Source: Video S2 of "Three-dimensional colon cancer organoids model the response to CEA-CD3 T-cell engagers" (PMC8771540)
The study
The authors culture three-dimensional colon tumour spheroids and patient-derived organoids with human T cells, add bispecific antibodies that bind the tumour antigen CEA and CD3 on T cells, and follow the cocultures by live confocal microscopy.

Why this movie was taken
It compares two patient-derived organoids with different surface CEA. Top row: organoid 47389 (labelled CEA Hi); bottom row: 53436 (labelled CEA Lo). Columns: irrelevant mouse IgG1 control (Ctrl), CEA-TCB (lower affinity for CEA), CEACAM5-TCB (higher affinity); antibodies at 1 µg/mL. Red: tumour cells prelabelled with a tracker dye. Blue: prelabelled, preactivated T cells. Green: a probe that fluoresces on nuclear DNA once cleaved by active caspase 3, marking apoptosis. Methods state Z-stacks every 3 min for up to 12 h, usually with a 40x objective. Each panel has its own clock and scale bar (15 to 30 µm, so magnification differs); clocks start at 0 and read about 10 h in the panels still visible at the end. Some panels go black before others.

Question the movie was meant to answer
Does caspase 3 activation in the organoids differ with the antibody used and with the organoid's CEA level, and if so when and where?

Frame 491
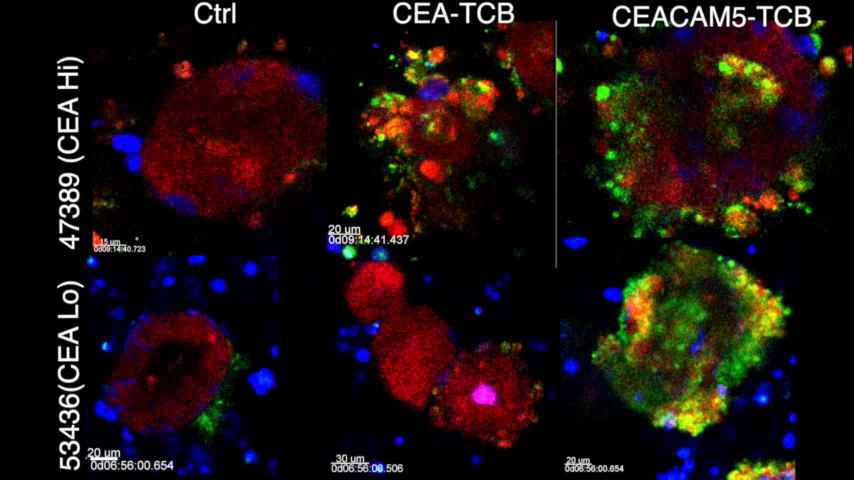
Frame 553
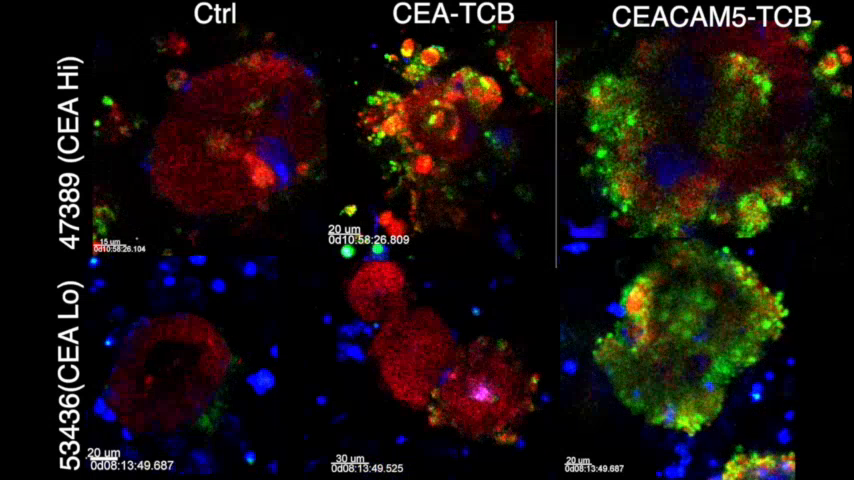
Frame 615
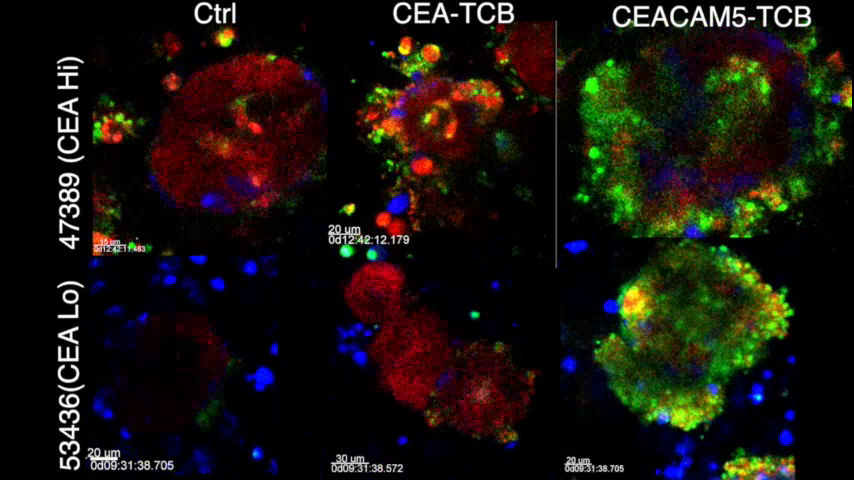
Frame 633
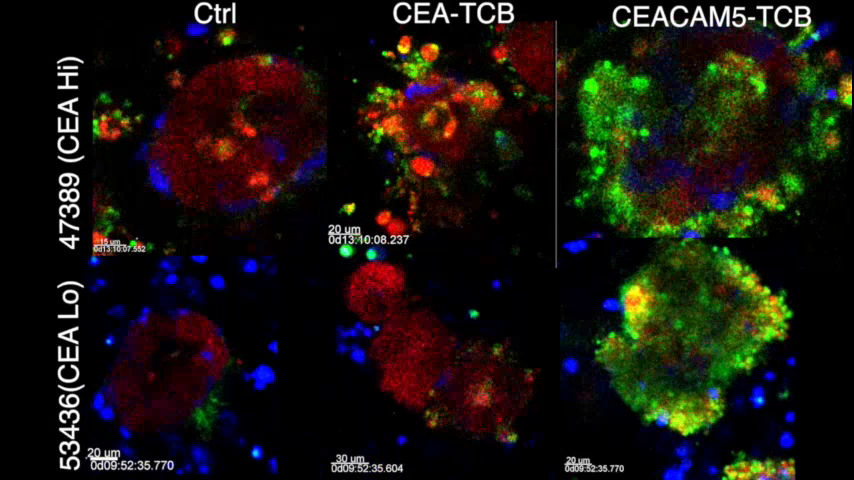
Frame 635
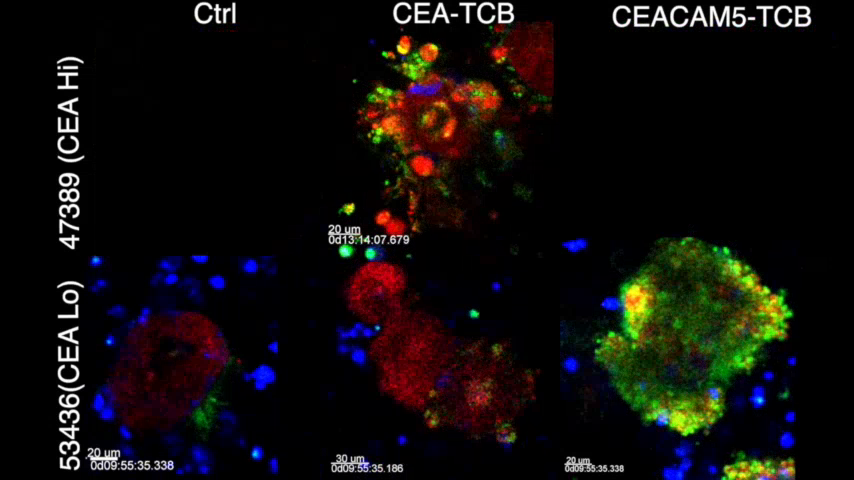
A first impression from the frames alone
T cells line the edge of the dying zone while its interior stays T-cell-poor, like a moving front. Seen: as caspase signal fills the flank (frames 459-633), T-cell dye is sparse inside it and lies mainly along its inner border. It forms a broad patch there at 542-570 and a chain of bodies at 611-633 that reaches into the lower epithelium. Established: cytotoxic T cells can detach from dying targets and engage new ones. Inference: killing may advance cell layer by cell layer, with T cells leaving spent targets. The alternative is death spreading by a soluble factor, with T cells arriving later. The notes describe crowding then dispersal, but not this spatial exclusion.

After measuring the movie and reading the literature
T cells border dying tissue; no T-led front
In one treated tumour organoid, T cells lie along the inner border of a dying flank and are scarce inside it, but the flank grows more outward than inward, and T cells at its edge do not predict where it advances.

Not testable here: no 3D tracks, no perforin or cytokine blockade, and only one organoid of this kind in one section. Mechanism therefore remains open, and the test that best addresses a T-cell-led front came out negative.

The spatial pattern is real. In the CEACAM5-TCB-treated 47389 organoid, T-cell dye covers 2.6% of the caspase flank from frame 459 on, against 11.2% and 14.9% in the tissue just inside it. Border exceeds flank in 8 of 8 time blocks, and artificial T cells of ordinary brightness would have been seen in the green flank, though faint ones might not.

The dying zone does spread inward somewhat. At a fixed threshold its inner edge moves 8 pixels inward between frames 491 and 629 (8 of 12 row bands inward, 3 outward). Its outer edge moves 21 pixels outward in 12 of 12. Bright or relative thresholds show little or no net inward movement. Earlier, in the upper rows, the half-maximum edge jumped inward before receding. Swelling or shedding of dead cells would explain the outward growth, but that is inferred.

A front led by T cells predicts that the edge should advance where T cells stand just ahead of it. Across nine threshold and delay combinations it did not clearly do so. T-cell-occupied border also gained less caspase signal than empty border, although a T cell can displace tumour signal from a pixel.

Hit-and-leave killing is not ruled out. T cells occupied 10-12% of the flank at frames 351-431 and had largely left by 491-531, as caspase signal rose. At one depth, pixels visited early later gained far more caspase signal; at the other three depths they did not. The peak about 100 minutes before onset lies within what shifted maps give. Dead material in the lumen was T-cell-poor from the start, so emptiness need not mean departure.

The pattern is not general. Two of two other bispecific panels measured in this movie lack it, and one of three S1 panels partly shows it. Videos S3 and S5 cannot test it.

Fig. 2E appears to show this organoid with the same arrangement, undescribed, and a Fig. S4 still shows partial segregation in another culture. Figs 1, 3 and 6 plot no T-cell location. Nearest work is PMC9849137, showing serial killing in patient organoids; PMC11087266 shows infiltration before apoptosis. What is left as new is a T-cell-poor dying domain measured in one section.

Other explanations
1. Contact killing then departure, without an ordered T-led front (about 28%). For: occupancy peaks at 12.2% about 100 min before local onset; visited pixels gain more at 25-50 px depth. Against: that peak lies within the shifted-map null (difference -0.056, 5-95% -0.14 to +0.012); at the other three depths visited and unvisited gain alike (42 v 49, 31 v 26, 14 v 12.5), and the right rim, also visited (9.9%), gained 27 against 42 on the left.
2. T-cell-led inward front, the reader's inference (about 10%). For: modest inward spread, border T cells. Against: T cells ahead do not predict advance; T-occupied border gains least; larger outward growth.
3. Soluble factor such as IFN-gamma, T cells incidental (about 12%). For: paper reports IFN-gamma-dependent bystander death. Against: nothing decisive; not separable here.
4. Depth or display effect (about 5%). For: one section, faint late T cells, 29/50 recovery at low amplitude. Against: ordinary brightness always recovered.

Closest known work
PMC9849137 (opened, passages; nearest): live 3D tracking of engineered T cells in patient organoids; CD8 cells kill many cells in succession from an anchor point using protrusions. Same: T cells killing within live patient organoids. Differs: tracked cells; no T-cell-poor dead zone in passages read.
PMC11087266 (opened, passages): bispecifics on intestinal organoids, T-cell infiltration appears to precede apoptosis. Same order as the flank here. Differs: fixed sections, zones measured from organoid edge, not caspase edge.
PMC7614748 (opened, passages): receptor shedding helps killers detach. Differs: single synapses.
PMC11763756 (opened, passages): cibisatamab on spheroids; live imaging and caspase readouts are proposed as future additions.
PMC4979520, PMC5059872 (search openings only): detachment is needed for serial killing.
Left as new: only a measured T-cell-poor caspase domain with a T-cell-rich inner border, in one organoid section.

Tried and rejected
T cells ahead of edge predict advance: not found in 9 of 9 combinations as a clear effect. No positive control was run for that test, so a weak effect is not excluded. A wholly stationary inner edge, my earlier reading: withdrawn, fixed thresholds show modest inward spread. T cells confined to a low-red cleft: not supported, rho with earlier red +0.08 to +0.39. Masking by green: rejected for ordinary brightness. Onset-aligned T-cell peak: suggestive only. General rule across killed panels: rejected. Early T-cell visits predict later death: only 1 of 4 depth bins clearly. The second half of the script in a check crashed and was rerun in a check.

